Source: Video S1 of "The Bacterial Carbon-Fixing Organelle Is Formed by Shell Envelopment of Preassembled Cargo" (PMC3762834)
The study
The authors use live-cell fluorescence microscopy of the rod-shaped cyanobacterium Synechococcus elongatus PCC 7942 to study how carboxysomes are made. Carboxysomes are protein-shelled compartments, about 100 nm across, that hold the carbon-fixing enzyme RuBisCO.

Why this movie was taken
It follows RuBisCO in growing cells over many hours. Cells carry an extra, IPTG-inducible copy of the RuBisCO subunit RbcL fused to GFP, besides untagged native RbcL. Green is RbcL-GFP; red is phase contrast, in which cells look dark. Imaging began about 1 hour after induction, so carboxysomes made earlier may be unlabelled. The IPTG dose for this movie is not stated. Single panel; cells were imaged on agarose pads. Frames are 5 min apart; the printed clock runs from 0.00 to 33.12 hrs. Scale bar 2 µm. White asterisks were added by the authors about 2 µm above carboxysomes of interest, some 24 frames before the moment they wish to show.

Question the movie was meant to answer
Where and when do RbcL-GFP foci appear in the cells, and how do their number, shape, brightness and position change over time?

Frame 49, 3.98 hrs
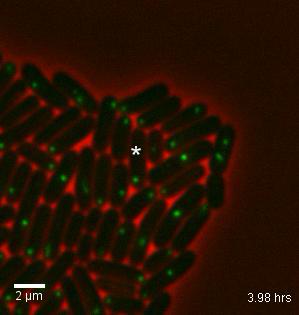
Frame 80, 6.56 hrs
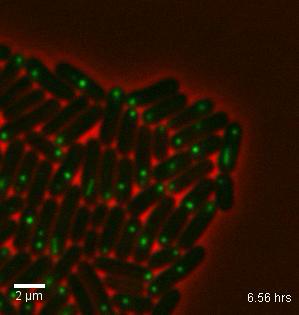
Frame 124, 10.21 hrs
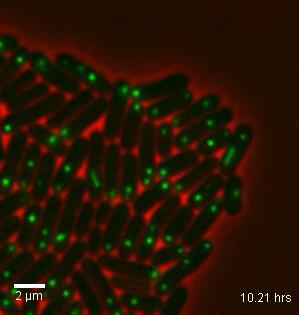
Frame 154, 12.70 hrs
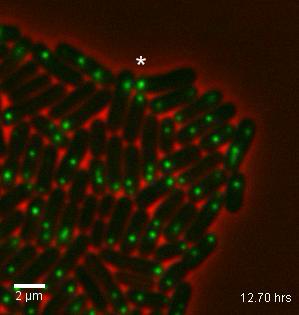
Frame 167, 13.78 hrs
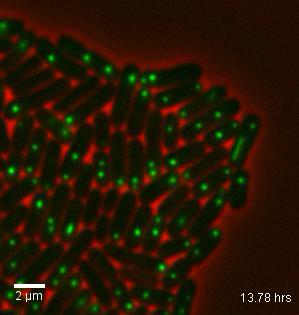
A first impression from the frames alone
RuBisCO bar collapses to half its length in about 30 min with total signal conserved. Seen: the bar shortens from about 1.1 to 0.5 µm between 8.2 and 8.7 h, its peak nearly doubles and its summed signal stays about the same. It later rotates without lengthening, so it did not merely turn end-on. Inference: extended cargo underwent a sudden condensation, as a liquid-like or weakly packed filament might round up when a scaffold or shell component arrives. Hours of stable bar followed by abrupt collapse suggest a threshold.

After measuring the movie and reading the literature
RuBisCO bar shrinks into a bright end
One of three rod-shaped clusters of the carbon-fixing enzyme RuBisCO shrank for good from about 1 µm to about 0.5 µm within about half an hour, one end brightening while the other drew in, with little change in total labelled enzyme.

What speaks against a strong claim comes first. Only 1 of 3 clear bars in this movie collapses quickly and for good. The second shortens, then partly re-extends and separates into a bright and a dim focus. The third grows a bright end over about 3 hours but never shortens to a spot. There is no 3D view, no photobleaching during collapse and no shell label, so the cause and the way material moves are untested. Neither other movie gave a verified bar.

The named bar does collapse. It is a rod about 1 µm long that slowly gains RuBisCO-GFP. From frame 100 its lower end brightens while its length hardly changes; in frames 104-107 the far end draws in, leaving an object about 0.5 µm long. Peak brightness rises 1.65-1.8 times, while summed signal rises only 8-13%, close to its earlier growth. A neighbouring focus stays flat and no frame is repeated. It was less sudden than described: the lower end was already brighter, and brief reversible asymmetries came earlier.

I simulated the alternatives. Even shrinkage would have raised the tail's signal per length to about 618 at 0.55 µm; 379 was measured. Tilt with the far end out of focus can imitate the measured profile. What argues against tilt is persistence: over the next 161 frames, while the object moves and turns in plane, its length never exceeds 0.67 µm. I therefore keep real compaction at about 85% and one-ended transfer at about 60%.

The source paper already says that bars "collapse or split" and cites this movie. Figure 1E-F, at 75-minute steps, closely matches the other two bars and shows their bright ends. The passages and figures I read give no collapse time course and no test of signal conservation.

The threshold-condensation idea is only partly supported. Shell protein is already on imaged bars, so its first arrival is an unlikely trigger; late closure is untested. Bar FRAP shows no recovery at 150 seconds in Figure 3C, but the extra traces are shallow, noisy and mostly 30 seconds long. Slow flow or folding of a stiff bundle remain possible. In vitro, Rubisco-CcmM droplets fuse although Rubisco looks immobile.

The deciding experiment is to bleach the far half of a bar before collapse and follow it in 3D with a scaffold or vertex label. This is a modest refinement of a reported event.

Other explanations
1. Tilt out of plane. For: simulated tilt with defocus reproduces a growing head and flat or falling tail, so the profile alone does not exclude it; f81-84 looks like tilt or defocus; B2's re-extension would fit tilt. Against for B1: a steady tilt would have to hold through 161 frames of movement and in-plane turning with length never above 0.67 µm. About 12% for B1; not excluded for B2.

2. Tail loss balanced by new RuBisCO at the head. For: GFP is still being made; B2 and B3 leave dim foci. Against: sum changes only 8-13% in B1. About 12%.

3. Display, exposure or focus artefact of the whole frame. Against: neighbour focus flat, no repeats. About 2%.

4. Uniform shrinkage. Against: predicted tail density 618 versus 379 measured. About 5%.

5. Shell arrival as trigger. CcmK4 is already on imaged bars (Fig S3A) and shell accumulates over about 1-3 h on foci (Fig S5). First arrival is unlikely; late closure or vertex proteins are untested.

6. Freely mixing liquid. Against: no recovery at 150 s in Fig 3C. But Fig S4 bleaches are shallow and noisy, B and C run only 30 s, and A rises briefly before a low 150 s point, so the evidence is modest. Slow viscoelastic flow and mechanical folding both remain.

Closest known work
PMC3762834 (source, opened): nearest. Same movie, same fate named, and bright-ended bars plotted at 75-min steps. Left as new: 5-min timing, near-conserved signal and one-ended profile for one bar, with partial support in two.

PMC8580825 (opened by keyword): Rubisco-CcmM droplets in vitro fuse although Rubisco shows no FRAP recovery; four-protein condensates fuse very slowly. Same: immobile-looking cargo can reshape. Differs: in vitro, no bars.

PMC8406218 (opened by keyword) and PMC3425506 (opened by keyword): mispositioned aggregates and shell-mutant ultrastructure; no bar collapse in passages returned.

PMC7382273, PMC6635877, PMC11973430, PMC9388693: openings only. Seven searches found no time-resolved bar collapse other than the source.

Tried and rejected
- Repeated or spliced frames: none. Global brightening: reference focus flat.
- Uniform contraction: rejected by simulation.
- Tail density as proof against tilt: withdrawn; simulated tilt with defocus can mimic it.
- More bars: detector hits at (148,174) and (152,133)/(148,144) are pairs of foci on inspection.
- Bars in S2/S3: none verified.
- Scale-bar auto-detection failed; scale read from a check.
- B1 fit after f107 and B3 fit at f201-208 (bent bar) not used.

